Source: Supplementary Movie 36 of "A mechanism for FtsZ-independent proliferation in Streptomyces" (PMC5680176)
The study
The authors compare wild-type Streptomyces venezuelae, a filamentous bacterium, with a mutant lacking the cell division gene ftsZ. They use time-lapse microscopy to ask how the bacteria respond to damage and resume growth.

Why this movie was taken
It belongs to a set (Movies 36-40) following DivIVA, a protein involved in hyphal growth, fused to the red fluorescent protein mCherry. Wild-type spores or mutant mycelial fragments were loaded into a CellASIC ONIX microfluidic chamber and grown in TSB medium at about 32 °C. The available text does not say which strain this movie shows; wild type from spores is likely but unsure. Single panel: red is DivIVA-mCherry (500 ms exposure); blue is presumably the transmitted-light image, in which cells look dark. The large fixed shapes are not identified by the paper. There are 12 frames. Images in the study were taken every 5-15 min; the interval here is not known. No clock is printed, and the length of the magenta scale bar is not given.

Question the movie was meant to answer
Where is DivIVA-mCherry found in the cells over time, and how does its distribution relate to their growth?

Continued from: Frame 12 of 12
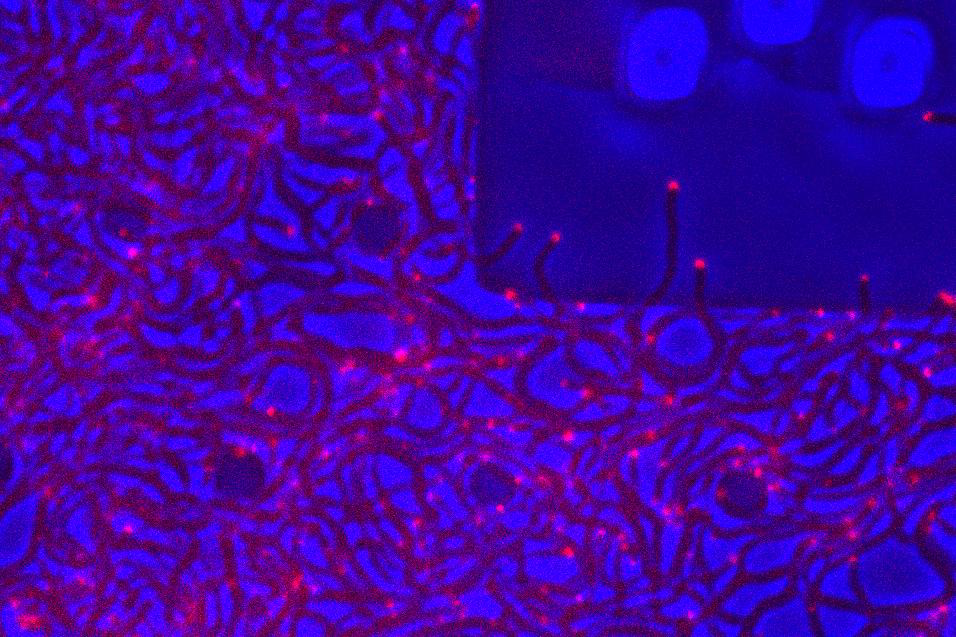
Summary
Streptomyces hyphae elongate by inserting wall at their poles. From other work, DivIVA organises the machinery that does this. Frame numbers are the only clock here; 11 intervals of 5-15 min would span roughly 1-3 h, if no images were skipped. The longer end is likelier: the hyphae nearly double the area they cover in three intervals (frames 1-4), and another Streptomyces microfluidic culture grew at 0.45 per hour, doubling in about 1.5 h (PMC6727546).

In frame 1 the short, separate filaments carry DivIVA-mCherry mainly as polar caps, some at one end and some at both. Through frames 2-4 capped ends advance, while new poles arise from flank foci and from caps that appear to split at the apex. In frames 5-9, weak foci left behind on older wall become branches after varying delays, and the small isolated cell's silent old end begins growing (frames 7-8). Each new pole adds a growth site, so scattered filaments become a mesh, with roughly four times as many detectable foci by the end. Hyphae whose tips are blocked bow outward, most clearly the bent cell against the block (frames 4-6). In frames 10-12 hyphae close the remaining gap, displace one another's older wall and extend into the block's outline behind capped tips.

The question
DivIVA-mCherry sits mostly in compact foci at hyphal apices and at future branch sites. Capped ends lengthen while older side wall shows no obvious elongation (frames 1-4), foci often precede branches (frames 1-2, 4-6), and a silent pole starts clear growth after DivIVA assembles there (frames 7-8). The movie answers clearly where DivIVA lies and that it predicts growth, but only partly how the two are related. It cannot show that DivIVA causes growth, and one hypha lengthened with almost no signal above background at its tip (frames 3-5). Crowding and defocus hide many origins after about frame 9. The strain, and any effect of losing FtsZ, remain unresolved.

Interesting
First, DivIVA foci wait for different times before outgrowth. The bend near the lower-right pillar held a focus of steady brightness in frames 4-5, then was nearly twice as bright when it branched in frame 6. In S. coelicolor, split-off foci grow before they branch, and a model in which branching starts at a critical focus size fits the data (PMC3297577). A threshold is therefore plausible here, but the frames are too sparse to show whether the rise came before outgrowth. Test: track focus intensity against branching time at short intervals while varying DivIVA levels.

Second, several tips advance within the block's outline (frames 11-12), probably through a thin space, perhaps by force. Entry is likely; force is uncertain, though buckling behind pinned tips suggests that tips can push. Test: take z-stacks, and grow hyphae in channels of known height and stiffness.

Third, tips curl in the chamber, including the isolated cell in open medium (frame 7), whereas most of those within the block run straighter (frame 12). Contact alone therefore does not explain curling, and one hypha bends within the block too, so lack of neighbours does not ensure straight growth. Uneven DivIVA or wall insertion across the tip, or drag, could bend them; confidence is low. Test: combine DivIVA imaging with fluorescent D-amino acids in open and confined spaces.

